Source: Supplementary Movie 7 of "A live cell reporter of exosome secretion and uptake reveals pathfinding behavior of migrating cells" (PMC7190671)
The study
The authors build brighter, stably expressed fluorescent reporters based on CD63, a protein enriched in exosomes (small vesicles that cells release), and use them to follow exosomes in and around living cells.

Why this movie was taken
It tests the two-colour version of the reporter on a living cell near extracellular exosome deposits. HT1080 human fibrosarcoma cells stably express pHluo_M153R-CD63-mScarlet. The pHluorin tag (green) fluoresces at neutral pH, as outside the cell, and is almost dark in acidic compartments. The mScarlet tag (red, shown as magenta) is on the same protein and does not depend on pH in this way. Where both are bright the overlap looks white. There is no separate membrane or nuclear marker. Live confocal imaging, 40x oil objective, 37 °C; single merged panel, one frame per minute, clock printed from 0 to 108 min. Scale bar 25 µm according to the caption. Any white or magenta arrows were added by the authors.

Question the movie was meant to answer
What happens, if anything, between the cell and the extracellular deposits over time, and does the colour of the reporter change, where and when?

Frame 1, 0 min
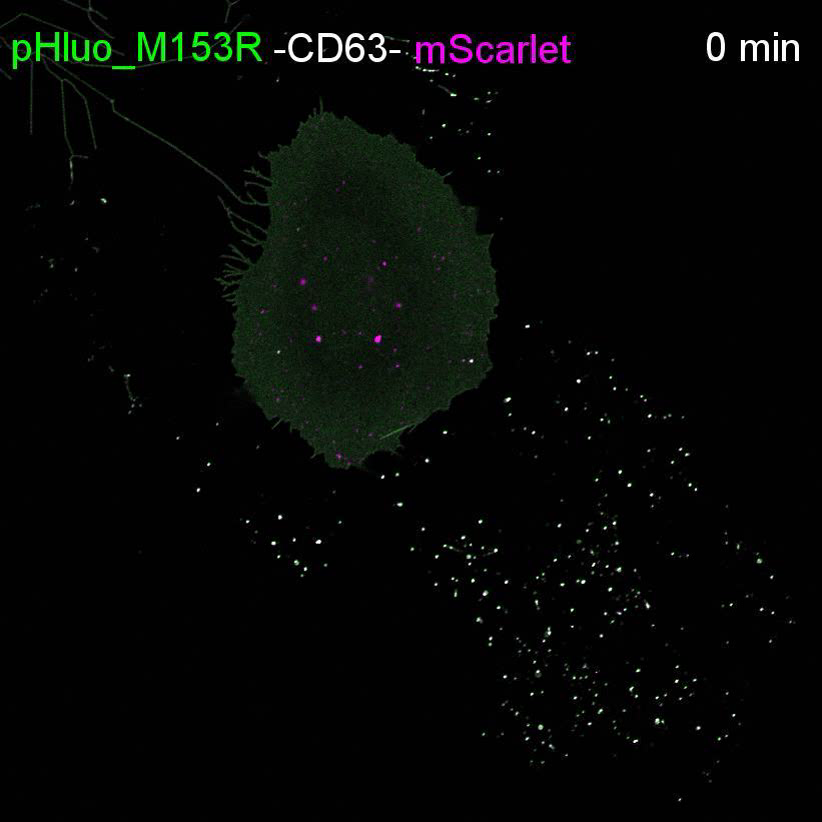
The fibrosarcoma cell makes CD63-bearing vesicles inside multivesicular endosomes and releases them as exosomes when those endosomes fuse with the plasma membrane. In this reporter, pHluorin sits on a loop of CD63 facing the endosome lumen or the outside, while mScarlet is on the cytosolic tail and so ends up inside the exosome. The two tags together therefore report the pH around the protein: both shine at neutral pH, and mScarlet alone remains in acidic endosomes and lysosomes. If the cell takes up a deposit and acidifies it, pHluorin should fade while mScarlet persists.

At the start, the cell is well spread, with a faint pHluorin signal across its surface and along its filopodia or retraction fibres, consistent with some CD63 in the plasma membrane. Scattered puncta inside show mScarlet almost alone, so these are probably acidic late endosomes or lysosomes. Outside, hundreds of puncta carry both signals, as expected for exosomes in neutral medium. They lie in a broad field beyond the cell, perhaps left along a migration path, but one frame cannot show which cell deposited them. A few double-positive puncta within the cell outline could be deposits beneath it or vesicles not yet acidified.

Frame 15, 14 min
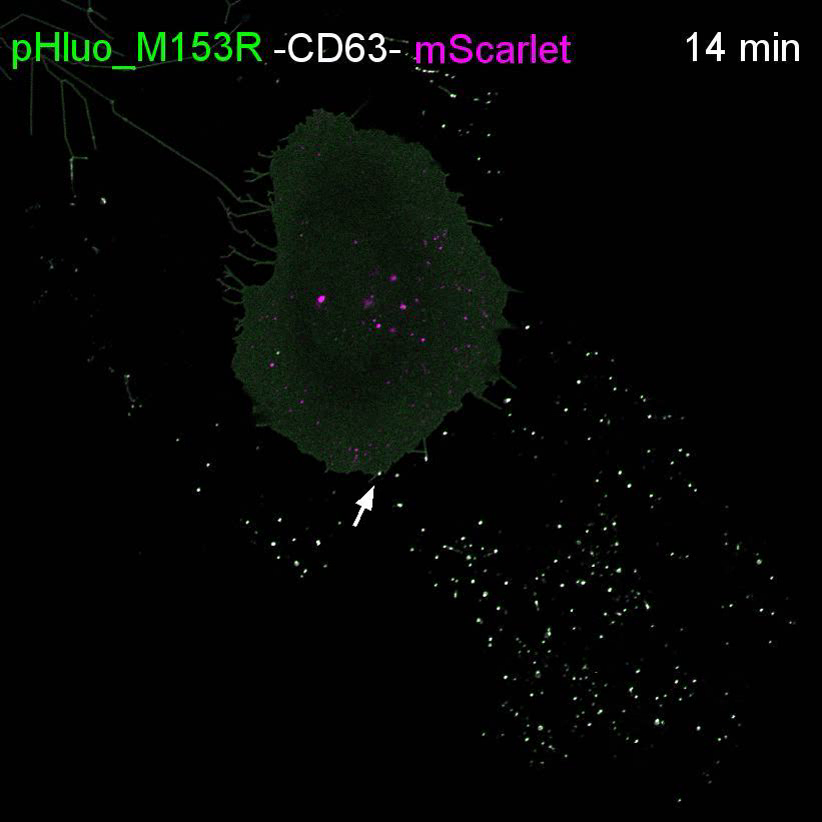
The cell is extending its lower margin and filopodia toward the deposits. A filopodium lies across the arrowed deposit from about 8 min, and by 14 min thin processes touch two deposits, the arrowed one now at the edge and slightly nearer the cell. It still carries both signals, so this is contact, not yet evidence of uptake. At the opposite, upper margin another deposit is touched at 5-6 min, overrun at 7-8 min and carried inward at 9-10 min. Both its tags dim together there, so the cell moved it, but its pH fate is not shown.

Acidification does show inside the cell. A bright double-positive punctum appears at a side margin at 1 min, where none lay at 0, drifts inward and between 6 and 7 min loses pHluorin but keeps mScarlet. One near the opposite edge does likewise between 1 and 3 min. Proton pumping by the V-ATPase would explain both, though I cannot tell whether they carry captured exosomes or the cell's own newly surfaced CD63. A third double-positive punctum stays fixed and unquenched, so it is probably a deposit beneath the cell.

The mScarlet-only endosomes cluster centrally around 9 min, then separate, probably carried by microtubule motors. Deposits away from the cell stay put and keep both signals, arguing against general pHluorin bleaching.

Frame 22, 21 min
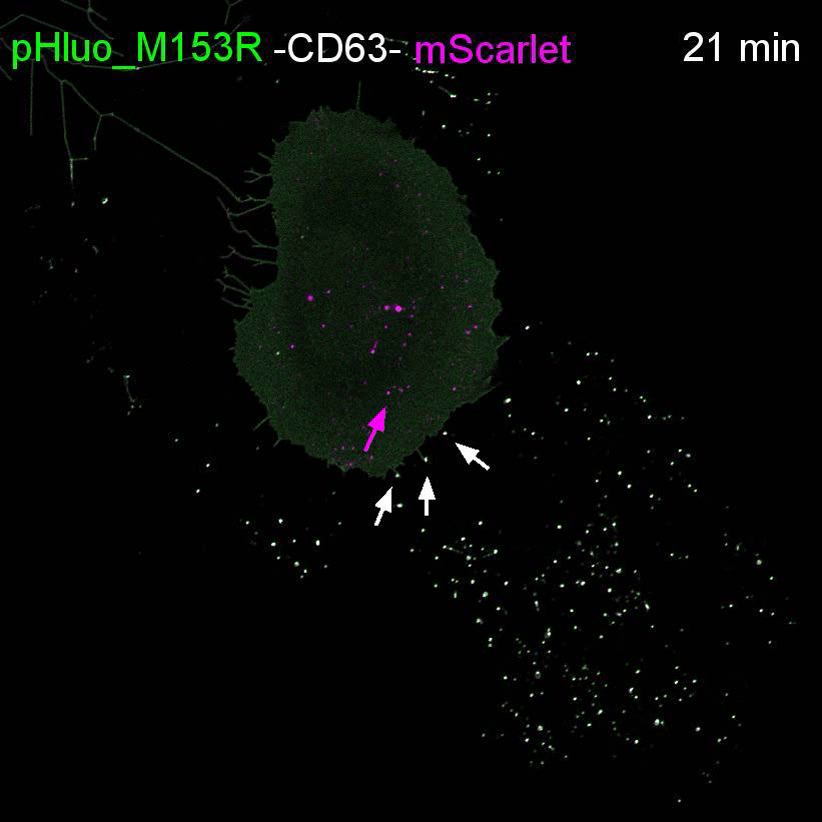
The cell now appears to take up the arrowed deposit and acidify it. At 15-16 min the punctum lies just inside the advancing margin, and at 17 min it has stepped farther inward, still shining with both tags. Its pHluorin is reduced by about two thirds at 18 min and almost gone at 19 min while mScarlet remains, so the signal was quenched rather than lost from focus. On the exosome surface, pHluorin would sense the endosome lumen directly. A drop within about 2 min suggests rapid V-ATPase acidification, or fusion with one of the mScarlet-only endosomes already clustered there.

The punctum hardly moves while it is being quenched, then travels inward in larger steps at 20 and 21 min, consistent with dynein-driven transport. The order is therefore movement, pause with acidification, and transport. By 21 min it is one of several similar puncta, so its identity relies partly on the authors' arrow. The entry route is not visible.

Three newly arrowed deposits, at or near the margin and its filopodia, barely move and keep both signals: proximity or contact alone does not quench pHluorin.

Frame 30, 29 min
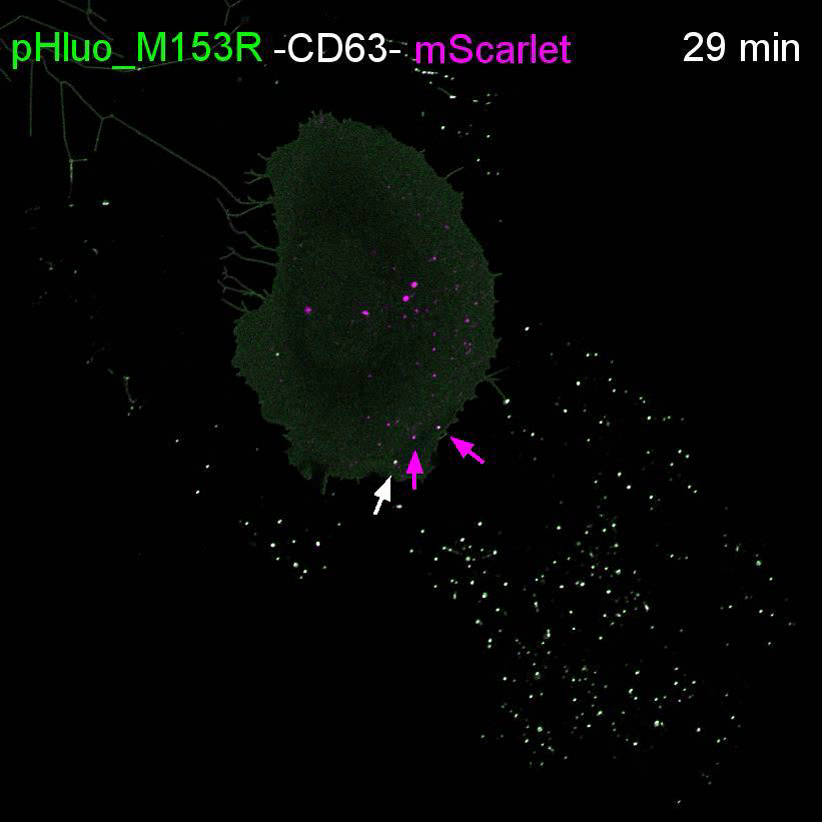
The cell draws in the second arrowed deposit and appears to acidify it, repeating the sequence seen with the first. Through about 24 min this deposit sits at a filopodium. It then moves inward in steps, at 25 min and again at 28-29 min with a pause between, while the surrounding margin holds or advances, so the cell is moving it rather than just spreading over it. Actin retrograde flow or filopodial retraction could do this; in other cells exosomes surf along filopodia before entry (reviewed in PMC12803517), and papillomavirus particles ride filopodia at the speed of actin retrograde flow (PMC2518865). At 28 min it still shows both tags, but by 29 min mScarlet dominates, so its compartment has probably sealed and acidified.

The deposit at the side margin shifts slightly inward and by 29 min has lost nearly half its pHluorin with mScarlet unchanged, so it is partly quenched. The third jumps inward between 28 and 29 min, inside the advancing margin, with pHluorin still bright: it is being moved but is not yet acidified. A newly extended filopodium reaches another deposit, which stays put and unquenched, again separating contact from acidification.

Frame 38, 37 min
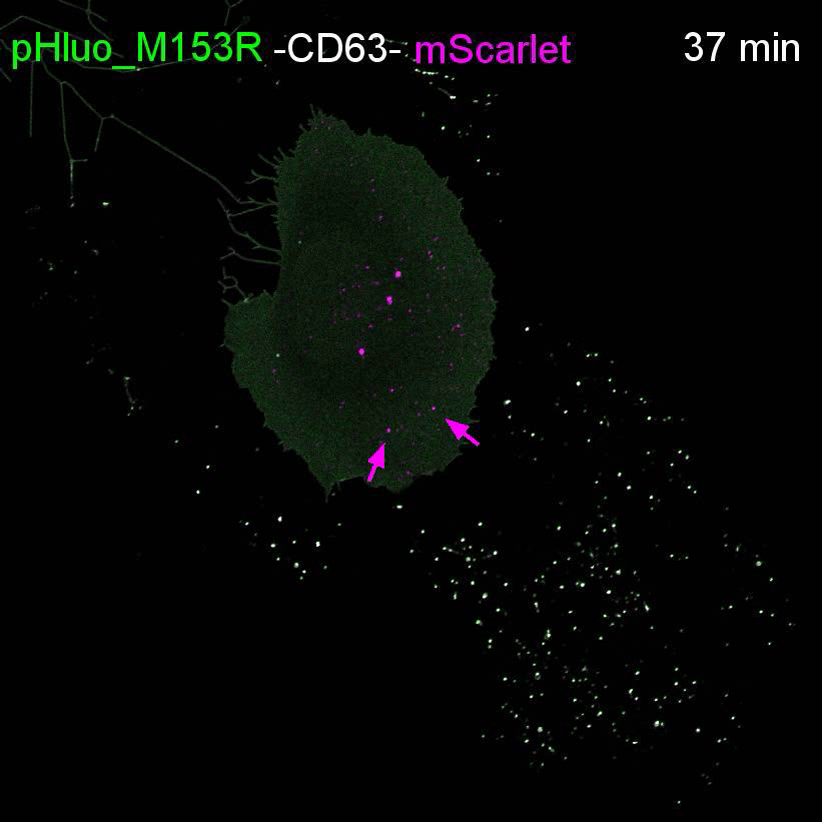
The cell has now acidified the two captured deposits that were still bright at 29 min, so all four arrowed deposits have followed the same sequence. The side-margin deposit is dominated by mScarlet by about 30 min, completing the partial quenching noted earlier. The third keeps both tags at 30 min but only mScarlet by 32 min. This short delay after its inward jump suggests that its compartment sealed and was then acidified quickly, by V-ATPase pumping or fusion with an acidic endosome. Both then move gradually inward, probably along microtubules, while the second becomes hard to distinguish from neighbouring endosomes.

The filopodium that had reached another deposit retracts without it; that deposit stays outside, unmoved and double-positive, so contact need not lead to capture. The fixed punctum within the cell outline also keeps pHluorin, still consistent with a deposit beneath the cell. Part of the lower margin meanwhile advances close to another deposit, which remains unquenched.

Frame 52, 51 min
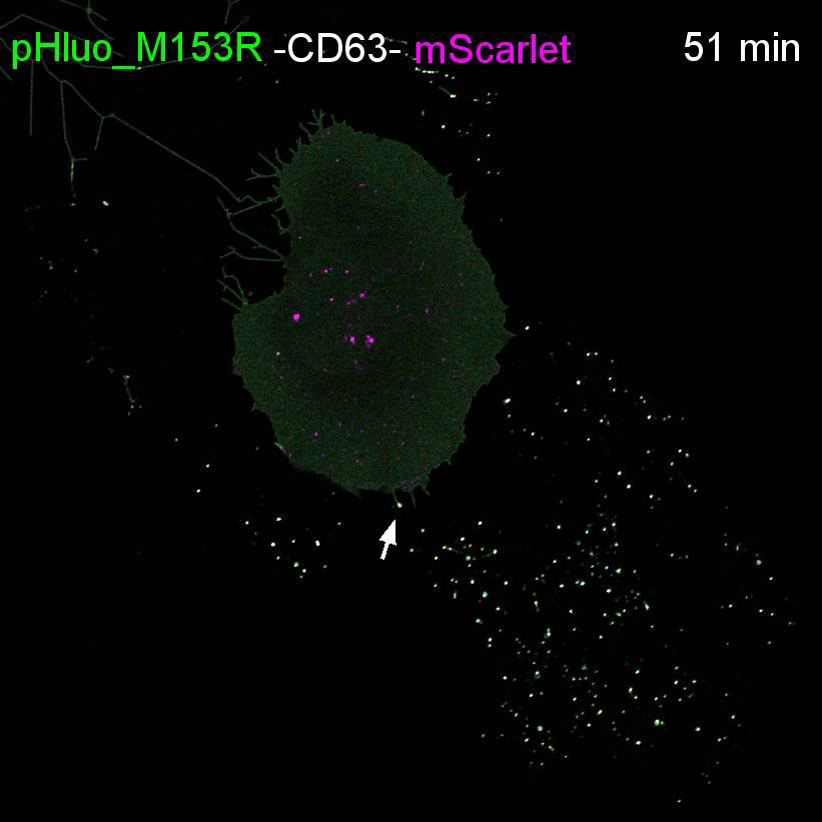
The cell now holds its next target at a filopodium without internalising it. The deposit that the lower margin was nearing at 37 min is touched by thin processes from about 42 min, and at 51 min one still ends on it. Over those 9 min or so it neither moves nor loses pHluorin, so its surface is still at near-neutral pH and probably outside the cell. It may be firmly stuck to the substrate, or the filopodium may not yet be pulling; the second captured deposit also waited at a filopodium before being drawn in.

Inside, the mScarlet-only endosomes keep shuffling: the largest come close together around 49 min and are apart again by 51 min, which fits motor-driven traffic better than lasting fusion. The earlier captured deposits can no longer be told from these endosomes, but no pHluorin reappears in them, so there is no sign of recycling to the surface. The fixed punctum within the outline stays put and unquenched as the cell shifts over it, strengthening the idea that it lies beneath.

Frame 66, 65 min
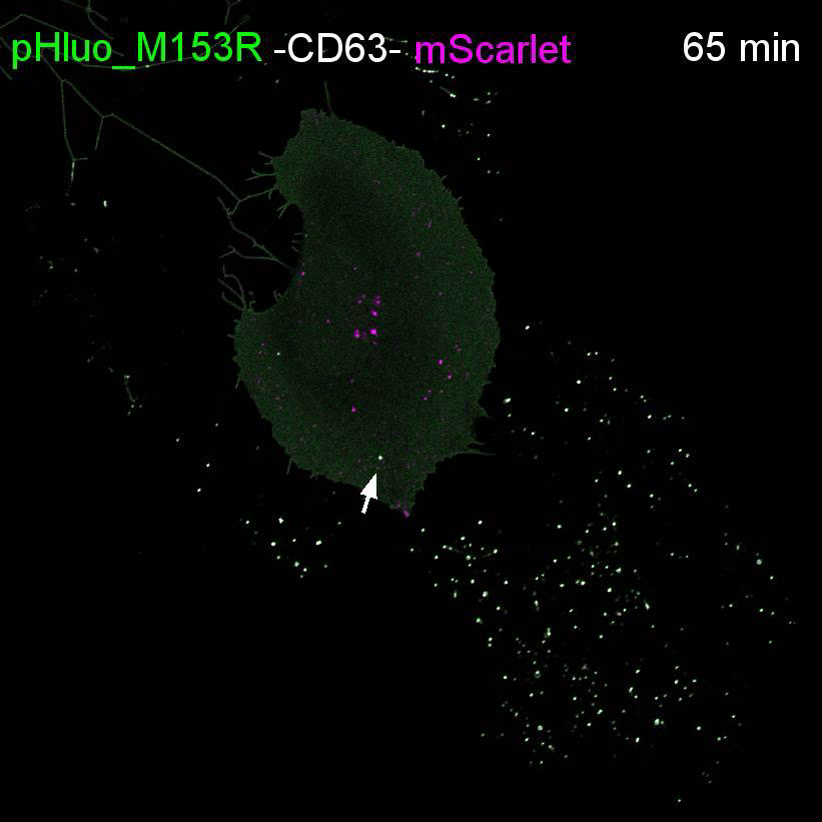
The cell finally moves the waiting deposit, ruling out permanent attachment to the substrate. The deposit stays at the margin's outermost point until 59 min. At 60-61 min both its tags dim together to about a quarter, as if it were lifted out of the focal plane within the advancing tip, and at 62 min it is bright again and clearly inside the outline. It keeps moving inward to 65 min, while a protrusion extends beyond its former site. The deposit therefore moves against the advance, rather than simply being overrun.

Both tags remain bright, so its pHluorin is still at near-neutral pH. It may be riding the cell surface on actin retrograde flow, or it may be in a newly sealed, not yet acidified endosome; the frames cannot separate these. The third deposit also moved inward before quenching.

The mScarlet-only endosomes make excursions toward the periphery and regroup centrally by 63-65 min, consistent with bidirectional motor transport, but none visibly merges with the deposit. The fixed punctum still keeps both tags, in contrast with this mobile one.

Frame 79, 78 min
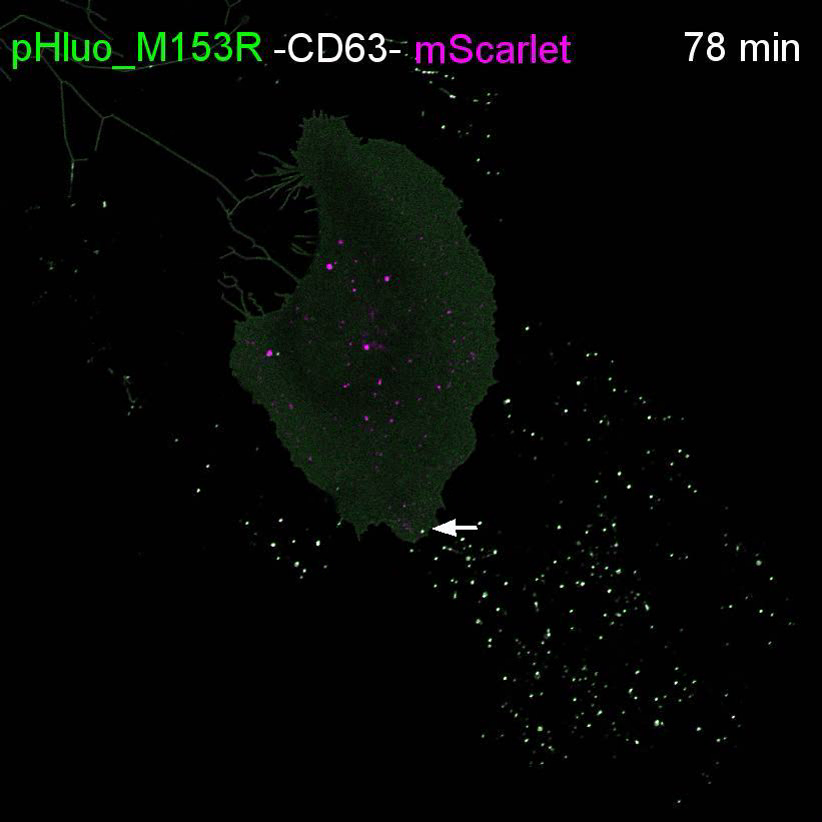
The cell has now acidified the fifth captured deposit, settling what was open at 65 min. At 66 min the punctum is in almost the same place but shows mainly mScarlet, and by 67 min mScarlet alone, so within about a minute the exosome-borne pHluorin went from neutral to acidic surroundings. This supports a sealed compartment that acidifies in the cell's outer zone, before long-range transport inward; V-ATPase pumping or fusion with an acidic vesicle could each do it.

The next arrowed deposit behaves differently so far. A thin process touches it at 68 min, and it stays put while the protrusion pushes up to it and, by 78 min, spreads past it. Being inside the outline therefore reflects margin advance, not transport, and both tags persist, so it is probably still outside, under or against the membrane.

A faint mScarlet-rich patch of small vesicles stays near this advancing tip, perhaps endosomes delivered there. Larger acidic endosomes disperse from the centre, and one sits beside the fixed punctum at 78 min without quenching it, consistent with that deposit lying outside the cell.

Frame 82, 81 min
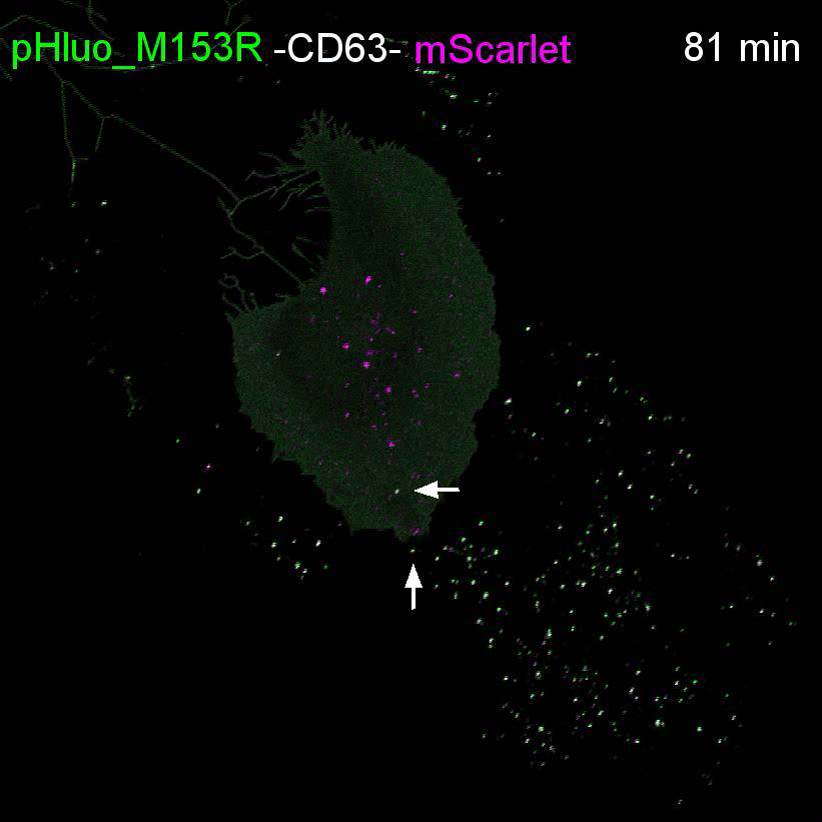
The cell now pulls the sixth arrowed deposit inward, where until 78 min only the margin was moving. At 79 min both its tags dim sharply, as the fifth deposit's did when it left its site, probably because it is lifted out of focus. By 80 min it is bright again and clearly displaced inward, and by 81 min it takes a still larger step, ending well behind the protrusion's tip while the tip itself hardly moves. It passes the mScarlet-rich vesicles near the tip yet keeps pHluorin, so its surroundings are still near neutral. As with the third and fifth deposits, movement precedes quenching. Retrograde actin flow could be carrying it on the membrane; the larger step would also fit motor transport of a new endosome that has not yet acidified.

The newly arrowed deposit just beyond the tip stays put and unquenched, so it is at most a candidate for capture. Small colour offsets on many outside deposits at 81 min should not be read as pH changes. The acidic endosome beside the fixed punctum has left by 79 min, and that punctum remains in place and double-positive: they passed close without fusing.

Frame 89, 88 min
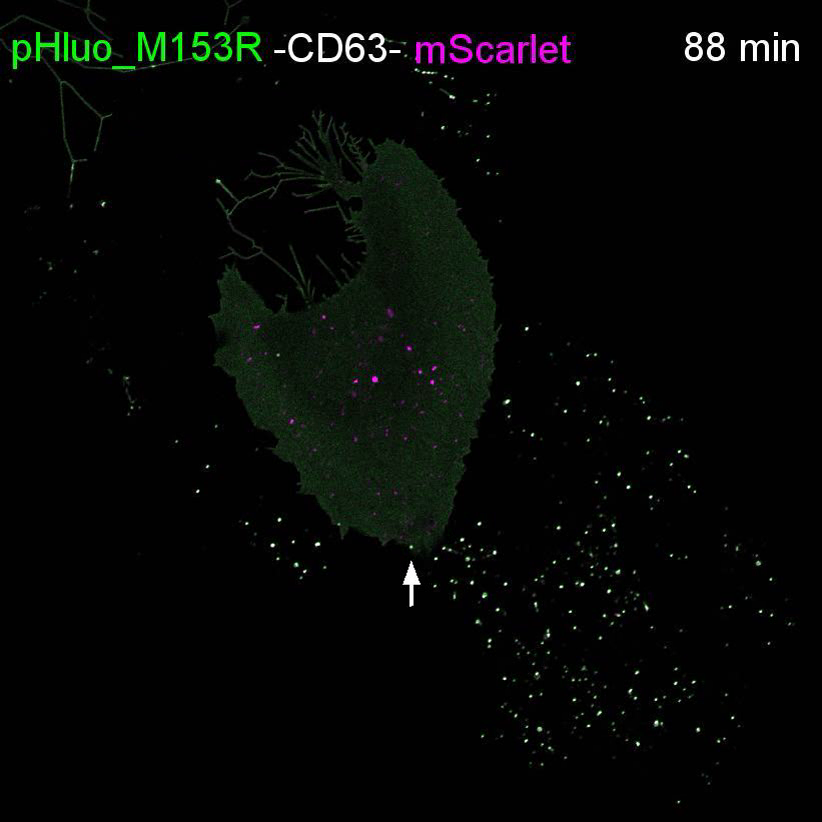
The cell has now acidified the sixth captured deposit. The punctum still carries pHluorin as it moves farther inward at 82 min, but shows mostly mScarlet by 83 min, so quenching took about a minute once under way. It had travelled about as far from its original site as the fifth deposit had before quenching, but ended deeper behind the broad margin. That fits either a sealed endosome transported before acidifying, or a deposit carried along the membrane and internalised late. After 84 min it can no longer be told from neighbouring endosomes.

The seventh deposit stays put while the lower margin probes around it: a thin process touches it at 82 min, others extend beside it at 84-86 min, and the broad margin reaches it at 87 min. At 88 min it shifts slightly inward with both tags, so this is contact and perhaps the start of pulling, without acidification.

The opposite, concave margin retracts, leaving pHluorin-positive fibres that fit CD63-bearing plasma membrane, and a long fibre loses its connection between 85 and 86 min, probably by breaking under tension. The fixed punctum within the outline remains unquenched.

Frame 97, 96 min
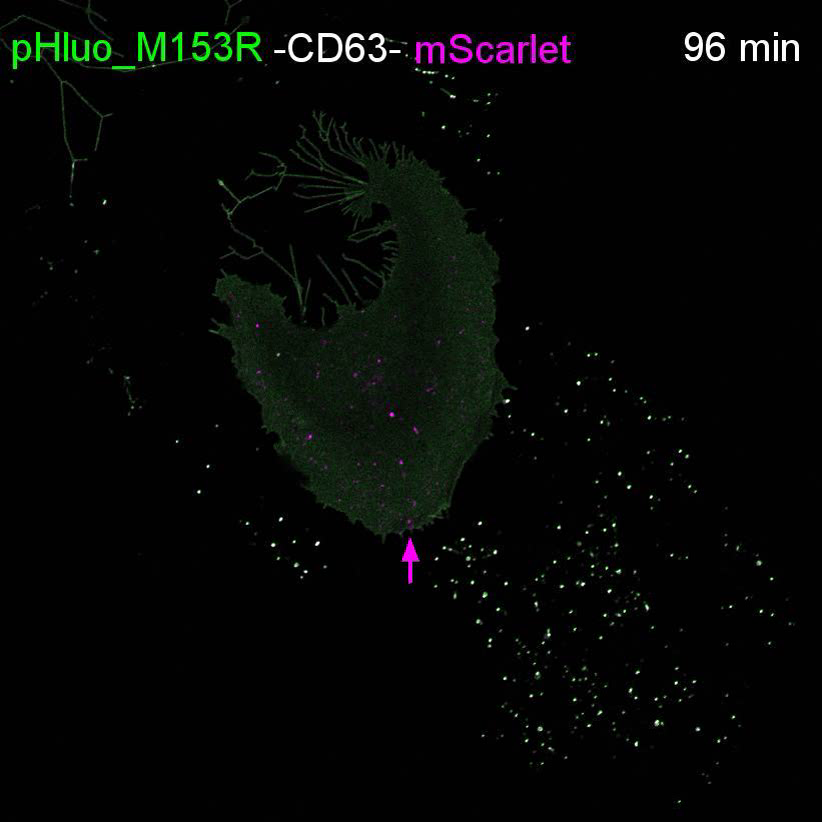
The cell has now captured and acidified the seventh deposit. The punctum moves inward most quickly at 89-90 min, ending inside the outline, while other deposits beyond this tip stay fixed. It then creeps inward near the margin until 95 min, still with pHluorin, and by 96 min shows almost only mScarlet. Acidification occurs close to the edge and within about a minute, so long-range transport inward is not required. The small mScarlet-rich vesicles around this tip could supply acid by fusing with the new compartment, but V-ATPase pumping alone could also do it. They also make the punctum's identity at 96 min partly dependent on the arrow.

The lower margin pulls back over this interval, so membrane retraction may have helped carry the deposit. Along the same margin, toward the side lobe, an unarrowed deposit leaves its site at 91-92 min with both tags, then fades from view, so its acidification is not shown. A side protrusion touches another deposit at 92 min, spreads right over it at 93 min and draws back by 96 min, leaving it unmoved and double-positive at the margin: being covered is not enough. The concave margin keeps retracting and exposes longer fibres. The fixed punctum within the outline remains unquenched.

